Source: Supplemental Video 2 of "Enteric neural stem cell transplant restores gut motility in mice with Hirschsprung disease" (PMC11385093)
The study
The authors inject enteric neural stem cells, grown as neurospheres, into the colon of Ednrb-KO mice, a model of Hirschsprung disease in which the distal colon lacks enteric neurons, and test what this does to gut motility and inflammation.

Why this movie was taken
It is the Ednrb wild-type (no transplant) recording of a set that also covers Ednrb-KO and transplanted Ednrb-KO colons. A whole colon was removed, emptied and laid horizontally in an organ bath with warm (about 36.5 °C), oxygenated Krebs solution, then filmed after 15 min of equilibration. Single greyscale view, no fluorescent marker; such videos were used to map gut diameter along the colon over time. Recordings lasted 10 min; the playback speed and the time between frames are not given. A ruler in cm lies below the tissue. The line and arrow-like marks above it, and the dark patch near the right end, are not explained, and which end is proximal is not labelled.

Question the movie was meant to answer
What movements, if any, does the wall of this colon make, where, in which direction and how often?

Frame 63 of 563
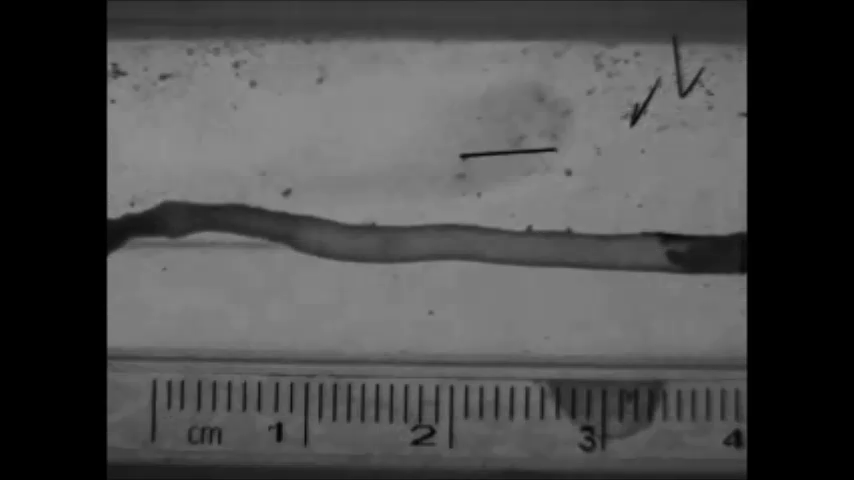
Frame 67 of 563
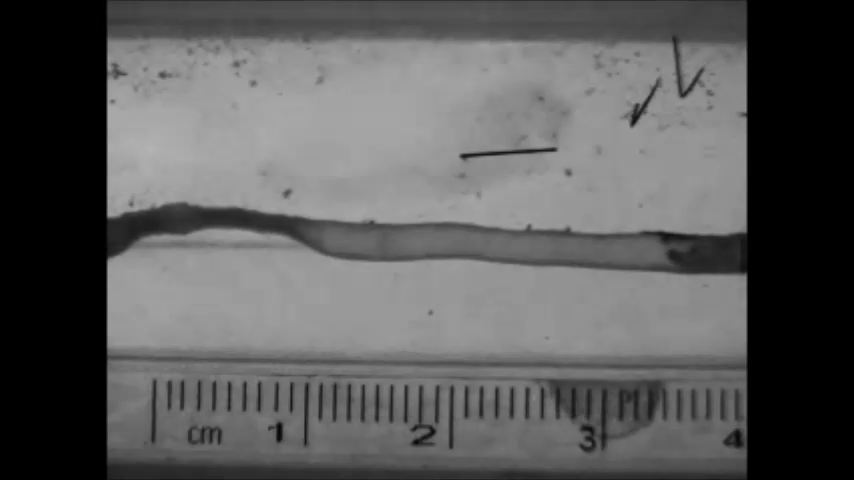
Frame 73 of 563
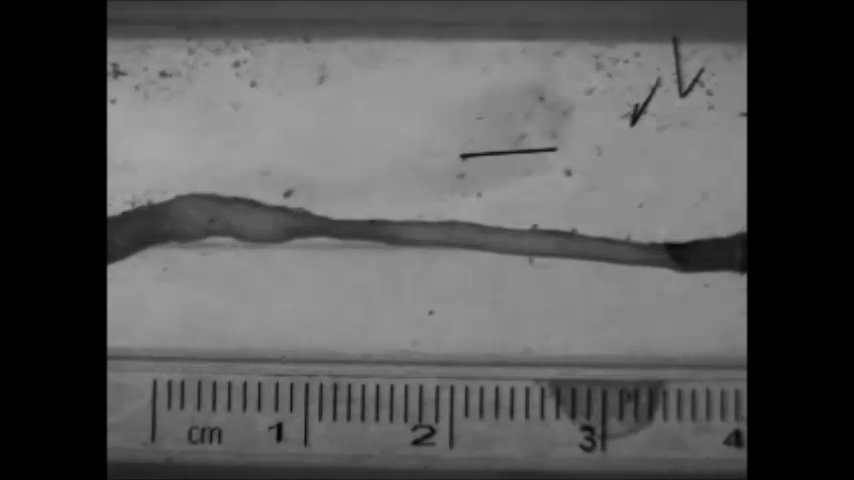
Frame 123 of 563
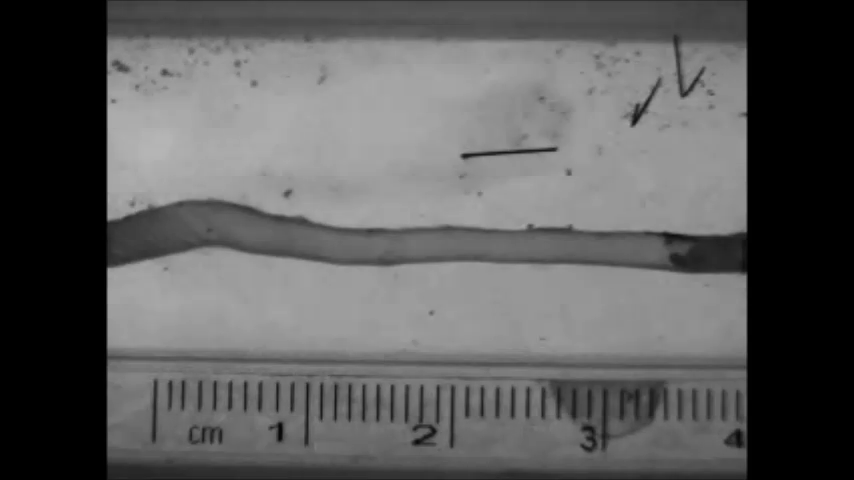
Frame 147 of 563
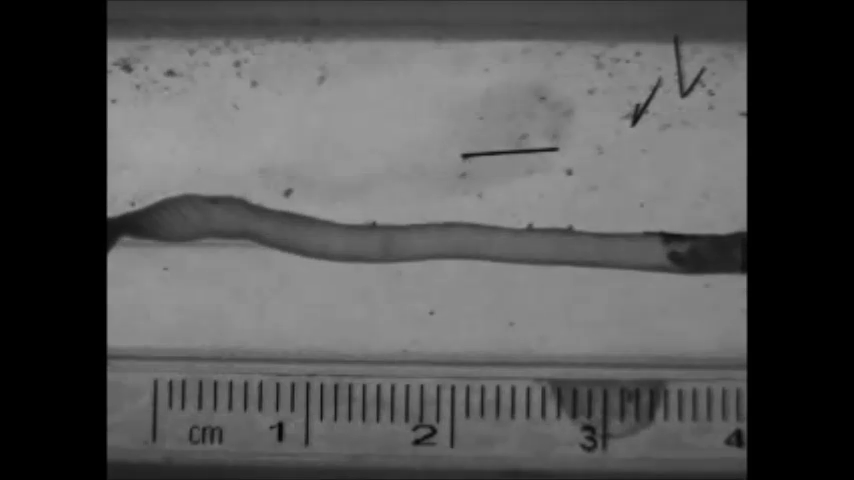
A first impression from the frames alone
Each sweep is a two-compartment hand-off with a stall near 1 cm, rather than one smoothly travelling ring. In all six sweeps the first centimetre closes within a few frames up to a sharp front near 1 cm, while the tube ahead stays open (frames 63–67, 225, 466). The first centimetre then reopens as the whole downstream stretch narrows almost together (frames 73, 322, 386, 469), with only a short ring creeping from about 1 to 1.4 cm. The front stops at about the same place each time, so that place probably matters biologically. It may be a boundary between proximal and distal enteric circuits, with distal excitation held off by inhibition. The cause is inference. A mechanical explanation, such as a change in wall thickness or folds, is also open.

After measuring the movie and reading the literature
Colon sweeps hand over in two steps
In six of six full sweeps in one normal mouse colon, the first centimetre squeezes shut while the rest stays wide, and the rest narrows only at about the moment the first part reopens and regains a similar volume.

What would settle the cause was not done and cannot be done from these files: opening the distal outlet, blocking nitric oxide, or recording the muscle. What follows is one normal colon, six sweeps.

In 6 of 6 sweeps the first centimetre shuts to under half its resting width while everything beyond stays wide. The front then creeps through 1.0-1.2 cm, clearly in 4 of 6 and only briefly in sweeps 2 and 5, so "stall" is too strong. The stretch from 1.5 to 3.2 cm then narrows within about two frames.

The hand-over is timed to proximal reopening. Distal narrowing at 3.2 cm begins 10.4 +/- 1.6 frames after closure but 0.3 +/- 0.6 frames from reopening. In 6 of 6 the distal part loses 62-80 uL as the proximal part gains 59-74 uL, the rates peaking within a frame. Backward flow is the natural inference; no flow was imaged.

The Methods suggest why. The colon was cannulated at both ends, the distal end leading to a pressure transducer, so a closed proximal plug would seal the distal part. The pressure trace in Fig 6B appears to be this recording: its peaks, read by eye, match the six sweeps and one isolated distal event within 1.5 frames. Distal width stays nearly flat in the wait.

I favour hydraulic gating, at about even odds. Several measurements count against it. Narrowing at 1.15-1.3 cm precedes reopening in 6 of 6. Sweep 2 loses distal volume early. The last pressure sub-peak is high although the proximal part is open. Wall specks show no clear early distal activity. A travelling wave could show the same timing. Neural hold-off, the first reader's idea, is known in mouse colon (PMC8355373) and may act here, alone or as well. A step in wall anatomy may set the place.

Other movies support little. In the transplanted colon 4 of 8 sweeps creep and then spread fast, mainly those without proximal closure; 4 of 8 do not. The knockout twice fills a distal bag that then empties abruptly. There is no second normal colon.

The paper maps this movie in Fig 6A and plots multi-peaked pressure in Fig 6B, but the passages read report only counts, one velocity, distance and pressure. Left as new is the match of distal onset to proximal reopening, with its volume exchange. The lesson is modest: one velocity number hides two phases, and a closed outlet may shape the second.

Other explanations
1. Neural hold-off: distal excitation masked by inhibition until it ends (about 35% as main cause; can coexist). For: PMC8355373 reports this in mouse colon, delay abolished by L-NOARG, synchrony kept with a fixed rod in the lumen; video 4 creep without proximal closure. Against: does not by itself predict the volume exchange. No blocker was used here.
2. Anatomical step at 1 cm (about 10% as main cause; may set the place). For: rest width falls near 0.9-1.0 cm, folds end there; the slow-down is at about the same place in 6 of 6. Against: the dwell varies 3-9 frames.
3. Purely passive distal drainage (about 4%). Against: last pressure sub-peak at full distal narrowing; the same stretch narrows alone at 516-544.
4. Segmentation or playback artefact (under 1%): seen in raw frames and in the authors' own map.

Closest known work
All opened as passages, not in full, unless noted.
PMC8355373, nearest: mouse colon; neural inputs synchronous in proximal and distal colon while only the proximal part contracts; distal delay credited to descending inhibition. Same: proximal contraction with distal hold-off. Differs: no volume return or distal onset tied to proximal reopening in the passages read. What is left as new: that timing and volume match in 6 sweeps of one colon, and its match to the pressure sub-peaks.
PMC3622892: rabbit colon; defines isovolumetric states and says contraction against resistance raises pressure with little shortening. Same principle, no such hand-over in passages read.
PMC6391068: mouse proximal and distal colon differ in wiring; CMMCs start proximally and do not always reach the distal part.
PMC11390470: loperamide stops mid/distal but not proximal complexes.
PMC5307310: rabbit; simultaneous pressure with propagating contraction.
PMC3997013: abstract opening only, not opened.

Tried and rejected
A fixed-background map failed distally in sweeps 2-3; replaced. Wall-speck motion gave no clear early distal activity, and the dark-patch edge was too noisy. Video 4 was first read as repeating the pattern; counting gave 4 of 8 sweeps for the creep and none for the full hand-over. Video 3 diameters depend on a threshold affected by its dark wall, so only the large bag is used.

